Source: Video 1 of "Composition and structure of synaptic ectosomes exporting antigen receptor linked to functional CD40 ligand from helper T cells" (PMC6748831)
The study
The authors place human CD4+ T cells (expanded blood cells) on glass-supported lipid bilayers carrying chosen proteins in place of an antigen presenting cell, and study what T cells do with surface molecules such as CD40 ligand (CD40L) at the contact.

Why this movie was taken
To follow CD40L live during contact, with or without its receptor CD40 in the bilayer. All bilayers carry the adhesion molecule ICAM-1 and UCHT1-Fab (30 molecules/µm², an anti-CD3 fragment that engages the T cell receptor). Top row: no CD40; bottom row: with CD40. Columns: UCHT1-Fab; fluorescent anti-CD40L antibody, present during imaging; IRM (interference reflection, where close contact with the bilayer looks dark); merge of UCHT1-Fab (magenta) and anti-CD40L (green). Fluorescence is TIRF, which lights only about the lowest 200 nm. 37°C, first 15 min of contact; printed clock 00:00 to 14:59 (min:s). Scale bar length is not stated.

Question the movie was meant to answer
Where and when, if at all, is anti-CD40L signal seen at the contact, how does it relate to UCHT1-Fab, and does CD40 in the bilayer make a difference?

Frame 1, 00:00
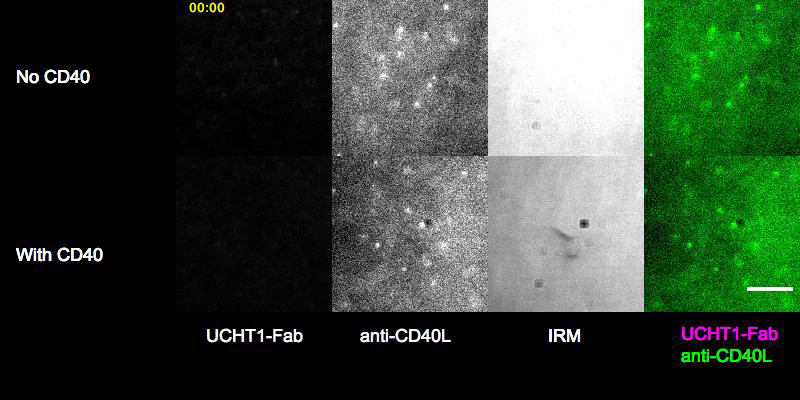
A helper T cell delivers help through the immunological synapse, and here a fluid bilayer replaces the antigen presenting cell. UCHT1-Fab engages the T cell receptor complex through CD3, while ICAM-1 holds the cell's integrin LFA-1. In other synapse work, engaged receptors gather into microclusters that actin flow carries inward to a central cluster, inside an LFA-1–ICAM-1 adhesion ring. CD40L, the signal that licenses B cells and dendritic cells, is partly held in intracellular stores in effector CD4+ cells and can reach the surface quickly after receptor triggering. The antibody is outside the cells, so it should report CD40L only once it is exposed. Comparing the two bilayers asks whether receptor triggering alone brings CD40L to the contact, or whether CD40 must be there to capture and hold it.

Neither bilayer has an established synapse yet. UCHT1-Fab is still dim and unclustered, as expected if no T cell receptors are gathering it, and IRM shows no broad dark footprint. The faint dark streaks on the CD40 bilayer could be a cell just touching down or out-of-focus material. The anti-CD40L haze and scattered puncta occur on both bilayers without contacts, so they are probably free or adsorbed antibody, the baseline against which cellular CD40L must be judged.

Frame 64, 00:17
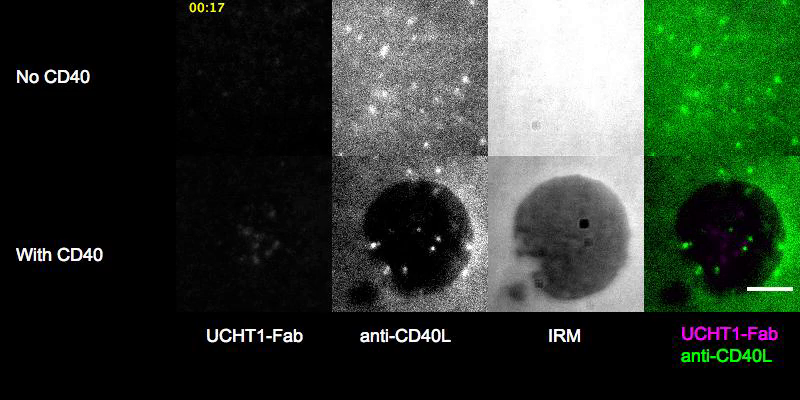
On the CD40 bilayer, a T cell has landed and spread in about 17 s, so the first frame's faint streaks were its touchdown. For roughly 5 s it holds only a small ring-like contact; by 8 s this has filled in irregularly, and it then spreads quickly into a broad, nearly round footprint. That acceleration suggests early receptor and LFA-1 engagement triggering actin-driven spreading. T cell receptors probably began engaging almost at once, since faint UCHT1-Fab microclusters appear near the middle from about 8–11 s and brighten.

The anti-CD40L haze disappears where the membrane comes close, because the cell displaces free antibody from the thin TIRF layer. No broad CD40L signal replaces it, so little is detectable yet, though the narrow cleft may also slow antibody entry. The few puncta inside could be trapped background antibody or early CD40L; they do not clearly match UCHT1-Fab.

The CD40-free field still has no cell, so CD40's effect cannot be judged.

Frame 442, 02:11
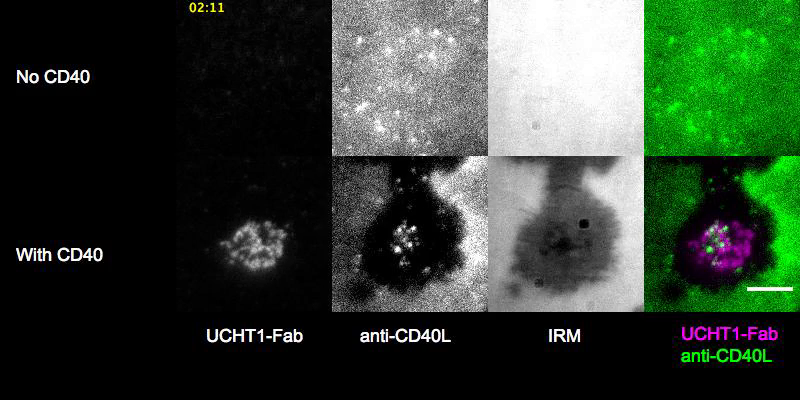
The T cell has moved from spreading to contracting, and it is now building a centre. Its footprint peaks by about 35 s, with UCHT1-Fab microclusters scattered widely beneath it. The edge then retracts and turns ragged, while the microclusters brighten, form a loose ring by about 01:14 and pack into a smaller patch. Because this patch shrinks more than the footprint, receptors are probably being carried inward by actin flow, leaving an outer zone where LFA-1–ICAM-1 adhesion would be expected (neither is labelled).

One anti-CD40L punctum settles near the centre from about 00:43 and stays. From about 01:14 more gather on the side facing a neighbouring contact, some shifting inward, and by 02:11 they form a group over part of the patch. Some overlap UCHT1-Fab clusters and others sit in gaps between them. This looks like real CD40L exposure, held by CD40 or freshly delivered from internal stores; inward-swept antibody aggregates remain possible. The tightest central contact, broadest around 00:35–00:50, is already shrinking before most puncta arrive, so they are unlikely to have started its loss.

The neighbouring contact, joined at one edge from about 00:50, has no clear UCHT1-Fab clusters. The CD40-free field remains empty.

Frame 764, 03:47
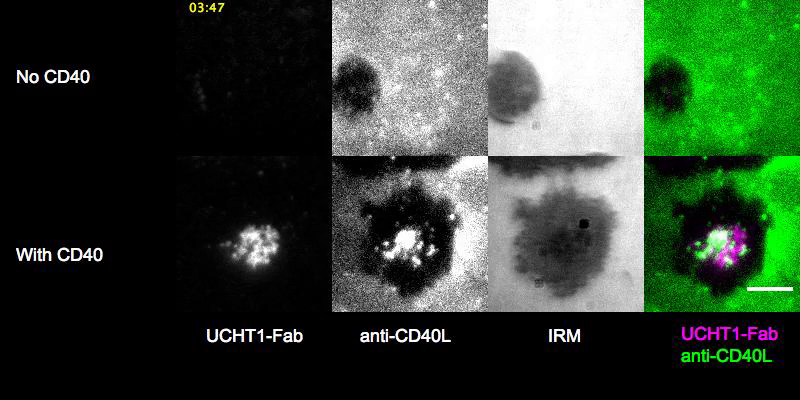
On CD40, the T cell is concentrating CD40L at the synapse centre. The anti-CD40L puncta brighten and coalesce from about 02:26, forming one dominant cluster with satellites by 03:29–03:47, while the UCHT1-Fab patch packs tighter. The dense CD40L cluster grows over the side of the patch where its first group formed and covers about a fifth of it by 03:47, so the two share a centre without fully mixing. Extra puncta in the outer zone around 03:14–03:29 thin out by 03:47, probably because some are carried inward. This sustained growth favours real CD40L, supplied from stores or surface and held by CD40, over swept antibody aggregates; crosslinking by the antibody could still enhance clustering. The neighbouring contact has largely separated.

From about 03:38, a cell finally lands without CD40. Its smooth, round contact excludes antibody and has only faint UCHT1-Fab microclusters, so its lack of clear CD40L clusters may simply reflect its youth.

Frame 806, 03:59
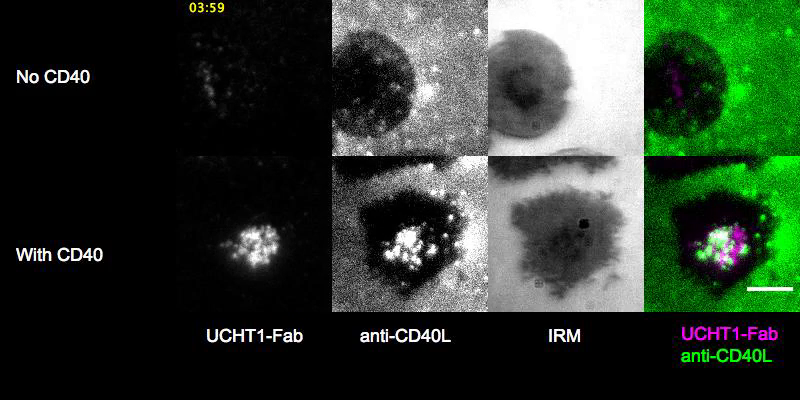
Without CD40, the newly landed T cell is spreading and engaging its receptors. Its edge advances fastest up to about 03:53, then slows, keeping a smooth, nearly round front. This even advance suggests actin polymerising around the rim, with LFA-1 gripping ICAM-1. UCHT1-Fab microclusters brighten into a short line with scattered spots. IRM darkens near the middle from 03:53 and becomes ring-like, so the membrane is being drawn closer there, perhaps by receptor–Fab bonds.

Anti-CD40L remains largely excluded. The few dim puncta under this cell resemble the background, and the bright patch by 03:59 lies outside its edge, so neither establishes CD40L exposure. The CD40-exposed cell also lacked clear CD40L this early, so no CD40 effect can yet be inferred.

On CD40, the central UCHT1-Fab and CD40L clusters largely persist while the margin turns more angular. Local protrusion and retraction can therefore continue around a stable centre. The puncta along one margin could be bound CD40L or background antibody.

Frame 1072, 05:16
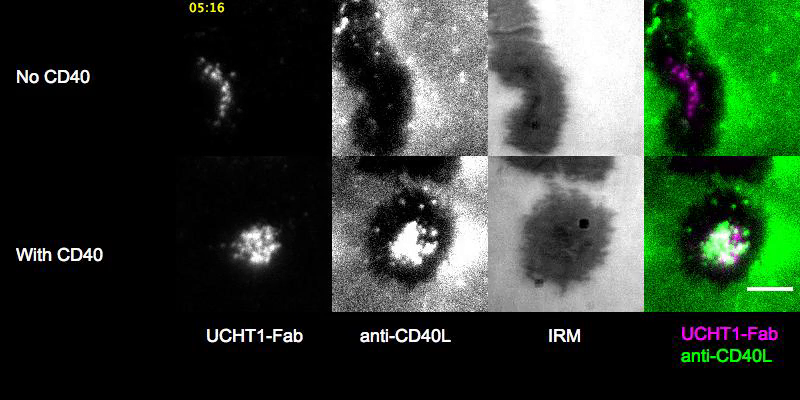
Without CD40, the T cell gathers its engaged receptors but still shows no CD40L there. By 04:26 its round footprint has indented along one side, and it becomes a crescent, probably through uneven actomyosin contraction. Scattered UCHT1-Fab microclusters converge, forming a bright curved line by 04:53 that follows the bent cell, so receptor transport works even without a compact centre. The tight IRM strip beneath it peaks around 04:14, then fades. The dim anti-CD40L puncta under the cell mostly disappear by 04:38, suggesting background. Brighter ones arise beneath an adjoining contact, away from UCHT1-Fab, and their origin is unclear.

This cell is now about 90 s old, an age when the CD40-exposed cell was already gathering CD40L. The contrast begins to favour capture by CD40, though it rests on one cell each.

On CD40, CD40L coalesces into a denser mass covering most of a nearly stable UCHT1-Fab patch, while the margin rounds up again. Outer puncta keep appearing, perhaps newly bound CD40L feeding the centre.

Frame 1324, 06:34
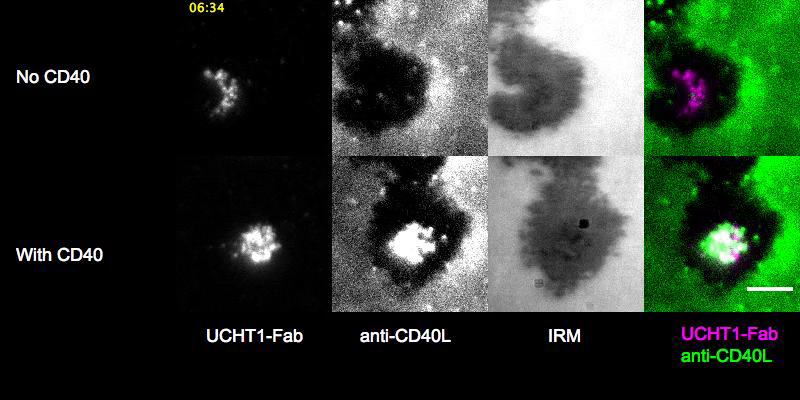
The two T cells are now in a maintenance phase, and their CD40L difference is getting harder to blame on age. Without CD40, the cell pushes its bent contact outward again on the convex side, mostly by about 06:07, and its indentation closes to a narrow cleft by 06:34 as the adjoining contact pulls away. Its UCHT1-Fab clusters draw into a shorter arc but form no round centre, probably because actin flow follows the bent cell. A few anti-CD40L puncta flicker beneath it around 06:07–06:28, one or two of them at the receptor arc, then fade by 06:34 without building up. At nearly 3 min old, it has passed the age when the CD40-exposed cell had clear central CD40L. This supports capture by CD40, though it is still one cell each.

On CD40, UCHT1-Fab stays packed and CD40L satellites merge into the central mass, which now covers about three quarters of the receptor patch. Outer puncta thin out by 06:34, consistent with inward transport, although release or internalisation is possible. The saturated signal hides any further central gain. The margin keeps remodelling and meets the neighbour again from about 05:44–05:58, without disturbing the centre.

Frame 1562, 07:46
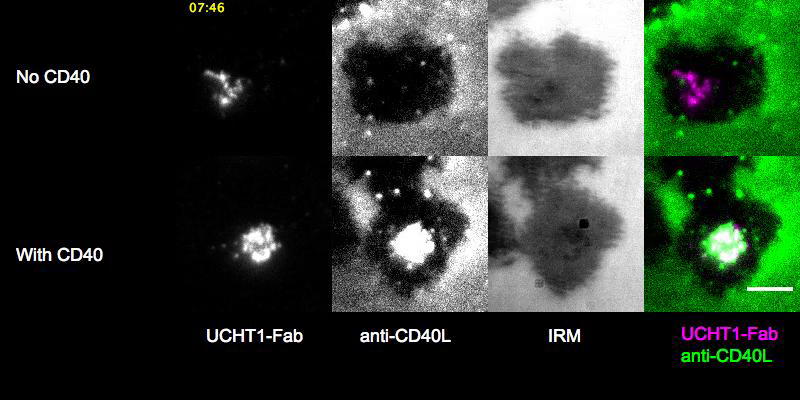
Without CD40, the T cell pushes its contact out on the side away from its UCHT1-Fab clusters, mostly by about 07:22. Its old cleft fills in by about 07:26, while a shallow notch opens where the adjoining contact has pulled away. The clusters pack into a short, angular patch that barely moves, so they end up off-centre, probably because uneven protrusion has given the cell a front and a rear. IRM stays darker beneath this patch than elsewhere, suggesting that receptor–Fab bonds keep the membrane closest there. Dim anti-CD40L puncta come and go across the contact but do not collect at the patch. At about 4 min of contact, receptor clustering alone has still not concentrated detectable CD40L, although brief exposure remains possible.

On CD40, the UCHT1-Fab patch holds its place and CD40L fills in the gaps along one side, making the central mass rounder. Another contact arrives nearby from about 07:22. Bright CD40L-antibody puncta gather near the junction with the first neighbour by 07:46; either cell could have supplied them, or they could be trapped antibody.

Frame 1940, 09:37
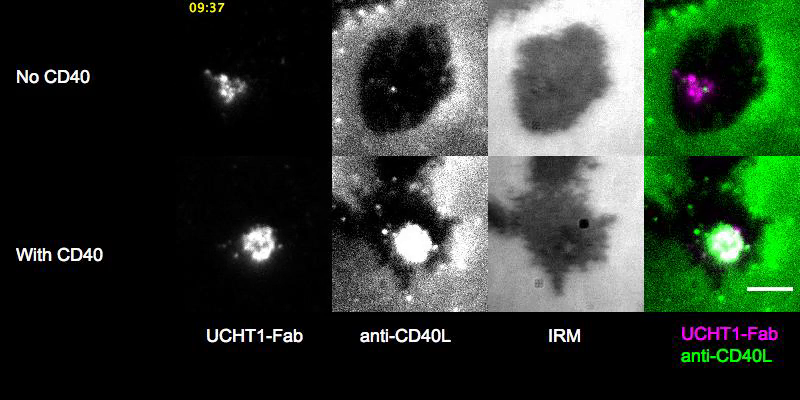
On CD40, the T cell holds its centre while its adhesive margin gives way. CD40L bumps at the edge of the central mass largely smooth out by 09:37, leaving it round over a barely moving UCHT1-Fab patch. Most bright puncta near the junction disappear by 08:43 without a clear path inward, so they may have been released, internalised or trapped antibody. Nearby contacts close in by 08:22, then partly withdraw. The margin becomes ragged and, mostly after 09:19, retracts between narrow projections, probably through local loss of LFA-1 grip and actomyosin pull.

Without CD40, the T cell closes its notch and reshapes repeatedly around an off-centre UCHT1-Fab patch. Scattered anti-CD40L puncta thin out, but one holds at the edge of that patch from about 08:30. It could be a little exposed CD40L or stuck antibody, and it does not grow. At about 6 min of contact, this further supports CD40-dependent accumulation. IRM remains darker under the patch than in the rest of the contact, so the membrane stays closest where receptors are engaged.

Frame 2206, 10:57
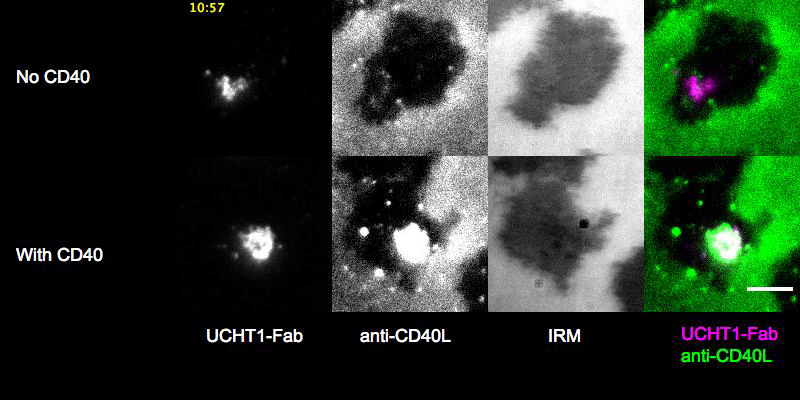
Without CD40, the T cell is polarising around its engaged receptors while keeping its grip there. Its contact lengthens away from the nearly stationary UCHT1-Fab patch, and by 10:45 an indentation narrows the patch side into a tail-like lobe, probably by actomyosin contraction at a developing rear. IRM stays at least as dark under that lobe as elsewhere, so the membrane remains close. Faint anti-CD40L signal appears there around 10:36–10:57; it could be antibody entering the cleft or dim CD40L. The persistent anti-CD40L punctum at the patch fades and is gone by 10:30, so no lasting CD40L store formed even at about 7 min.

On CD40, the T cell keeps its centre while its margin retreats in places and spreads in others. CD40L still dominates one side of the mass, where UCHT1-Fab is weaker, although nearly the whole receptor patch is now covered. So the two overlap without matching in density, perhaps because they arrive or are removed separately. Puncta reappear toward the neighbour around 10:03–10:18. A large one appears near the opposite margin by 10:39 and another along a retreating edge by 10:57. These could be CD40L clusters or antibody aggregates; none has yet joined the centre. Another cell spreads in nearby from about 10:30.

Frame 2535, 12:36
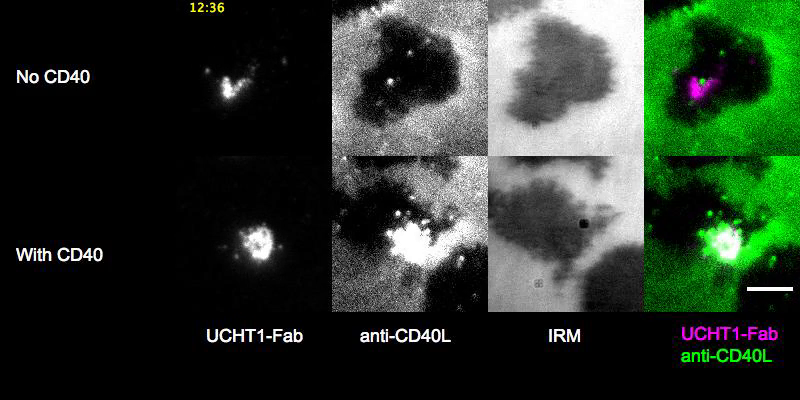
On CD40, the T cell keeps feeding its CD40L centre even as its adhesive margin retreats. Both large puncta move inward: the one along the retreating edge appears to join the central mass by about 11:56–12:03, and the other, travelling more slowly, reaches its rim by 12:36. This supports inward transport, probably by actin flow. The once-round mass becomes knobbly, perhaps because new clusters have not fully fused or because the mass is breaking up. UCHT1-Fab barely moves, so the margin's retreat, fastest around 11:30–12:03, leaves the centre near one edge. IRM no longer shows the membrane clearly closer under the centre than around it, so the centre may be loosening. Antibody haze reaches the mass there, so some CD40L could be left on the bilayer, though detachment is not shown. One neighbour separates and another spreads closer.

Without CD40, the T cell broadens its tail-like lobe by 11:30, then indents and refills its margin around a compact, V-shaped UCHT1-Fab patch. Anti-CD40L now shows briefly at the receptors: one punctum sits at the patch from about 11:15, several join around 11:37–12:12, brightest near 11:56, and they dwindle by 12:36. This may be a short burst of CD40L exposure, or antibody aggregates. Even at its peak it is at least twenty times weaker than the CD40-exposed cell's signal at the same contact age, so nearly 9 min builds no central mass.

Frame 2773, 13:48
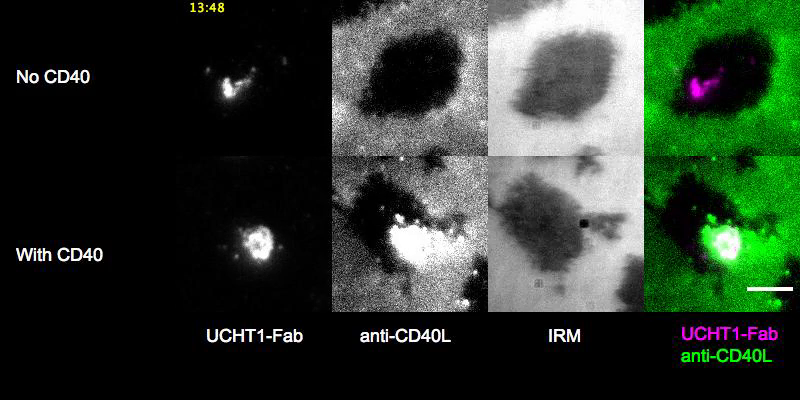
On CD40, the T cell keeps a lasting CD40L centre while its contact shrinks around it. The slower large punctum merges with the mass by about 12:45, so the centre is still gaining material. Most knobs on the mass smooth out by 13:24, favouring clusters fusing over the break-up I also considered at 12:36, although a few bumps remain on one side. UCHT1-Fab hardly moves, so the centre can persist while adhesion at the edge is renewed. That margin keeps reshaping, drawing in to a narrow projection beside the centre by 13:24–13:36, probably through actomyosin pull and local loss of LFA-1 grip. By 13:48 a thin rim of the UCHT1-Fab patch, up to about a tenth of its area, lies beyond close contact, and CD40L signal reaches past the same edge. Some of both could therefore stay on the bilayer as the cell draws back; antibody haze makes this less certain for CD40L. Nearby contacts withdraw.

Without CD40, the T cell indents by 13:24, then refills to a smooth oval by 13:48 around its fixed, V-shaped UCHT1-Fab patch. The puncta at the patch prove transient, and the contact is nearly free of anti-CD40L puncta by 13:48. After about 10 min, this strengthens the case that receptor engagement alone does not retain detectable CD40L, still in one cell.

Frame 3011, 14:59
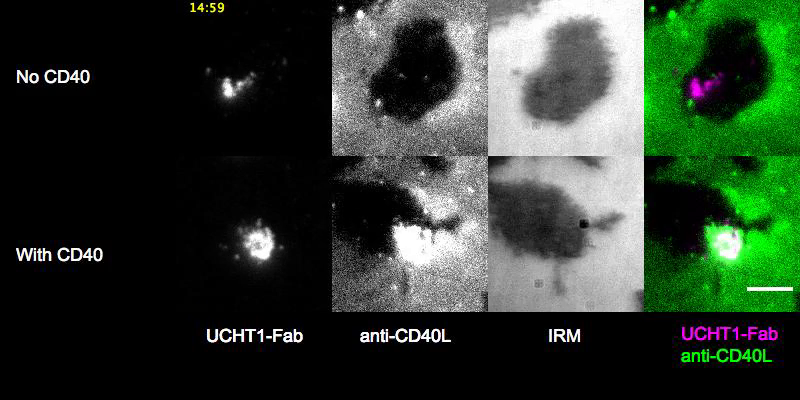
On CD40, the T cell shifts its adhesive contact away while its CD40L centre stays put. It sends out a short protrusion around 14:24–14:33, then withdraws it and extends the side opposite the centre by 14:59. The UCHT1-Fab patch barely moves, but its edge frays slightly after 14:48. IRM is now slightly darker around the centre than under it, so the membrane there is no longer the most closely held. CD40L puncta beside the mass disappear by then, perhaps merging with it, and the mass becomes more compact over UCHT1-Fab. Bright anti-CD40L haze lies beyond close contact, on both sides of the narrow projection by 14:33. It could be CD40L left on bilayer CD40, perhaps in shed vesicles, as when T cells leave CD40L-bearing vesicles on CD40-coated beads [PMC9203538], or fluorescence from the overhanging cell.

Without CD40, the T cell elongates, mostly after 14:24, around its unchanged V-shaped patch. One or two puncta appear at the patch from about 14:33 and another lies near the adjacent margin by the end, but they stay small. IRM still shows the membrane closest under its receptors. At about 11 min, receptor clustering still retains no CD40L mass. The pair supports CD40-dependent capture, although one cell each cannot separate this from cell-to-cell variation in CD40L supply.

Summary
A helper T cell engages its receptors, carries them inward and, where CD40 is available, builds a lasting CD40L centre over them. On CD40, the cell lands within seconds, spreads until about 00:35, then contracts as UCHT1-Fab microclusters converge, probably on actin flow. One CD40L punctum holds near the centre from about 00:43 and more gather from 01:14, some on UCHT1-Fab clusters and some between them. They coalesce on one side of the patch by 03:47 and cover most of it by 05:16–06:34. Later puncta move inward, and two large ones appear to join the mass, by about 12:03 and 12:45. The adhesive margin keeps remodelling and shifts away, leaving the centre at its edge by 14:59.

Without CD40, a cell first touches down at about 03:38. It gathers UCHT1-Fab into a curved line by 04:53, then a compact, off-centre patch, while its contact bends, refills and elongates. Anti-CD40L puncta appear only singly or as a brief, weak group at the receptors (about 11:37–12:12), and no central mass forms during about 11 min.

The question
The movie answers partly. Where and when are clear for the cell on CD40: anti-CD40L appears near the centre from about 00:43–01:14, is concentrated by 03:47 and persists to 14:59. It starts on one side of the UCHT1-Fab patch, then largely overlaps it without matching its density (03:47, 06:34, 10:57). Without CD40, receptors cluster but anti-CD40L does not accumulate (06:34, 10:57, 14:59), even at contact ages when the other cell had a bright mass. Its strongest signal at the receptors, near 11:56, is at least twenty times weaker than the other cell's at the same age.

This supports CD40-dependent capture or retention, but one main cell per condition cannot exclude variation in CD40L supply. Brief or dim exposure could be missed because antibody is excluded from the cleft. Bivalent antibody could also enhance clustering.

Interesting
1. On CD40, the UCHT1-Fab patch barely moves while the contact shifts; by 13:48–14:59 a thin rim of it, and CD40L signal, lie beyond close contact. From about 12:36 IRM no longer shows the membrane closest under the centre, whereas without CD40 it stays closest under the receptors to the end. Material may be left on the bilayer, perhaps as vesicles that widen the cleft. Companion Video 4 shows UCHT1-Fab and CD40 clusters staying behind with a thin remnant as a cell moves off, and T cells leave CD40L-bearing vesicles on CD40-coated beads [PMC9203538]. Confidence is moderate for material staying put, low for vesicles; a membrane dye, bleaching recovery and gentle cell removal would test attachment.

2. CD40L builds on one side of the UCHT1-Fab patch and still dominates there after covering nearly all of it. CD40L–CD40 and receptor–Fab complexes may arrive or be sorted separately; in companion Video 3, CD40 and UCHT1-Fab clusters also share a centre without matching exactly. Confidence is moderate for the asymmetry, low for mechanism, because saturation hides detail; super-resolution tracking with a monovalent probe, with and without actin inhibition, would help.

3. Without CD40, UCHT1-Fab forms an arc and then a V instead of a round centre, in a cell that bends and polarises. CD40 might stabilise synapse symmetry, but cells with elongated or scattered UCHT1-Fab patches also occur with CD40 in companion Video 3, so cell variation is the likelier reason. Confidence in a CD40 effect is very low; patch shape could be scored in many cells across CD40 densities, with CD40L blocked or deleted.

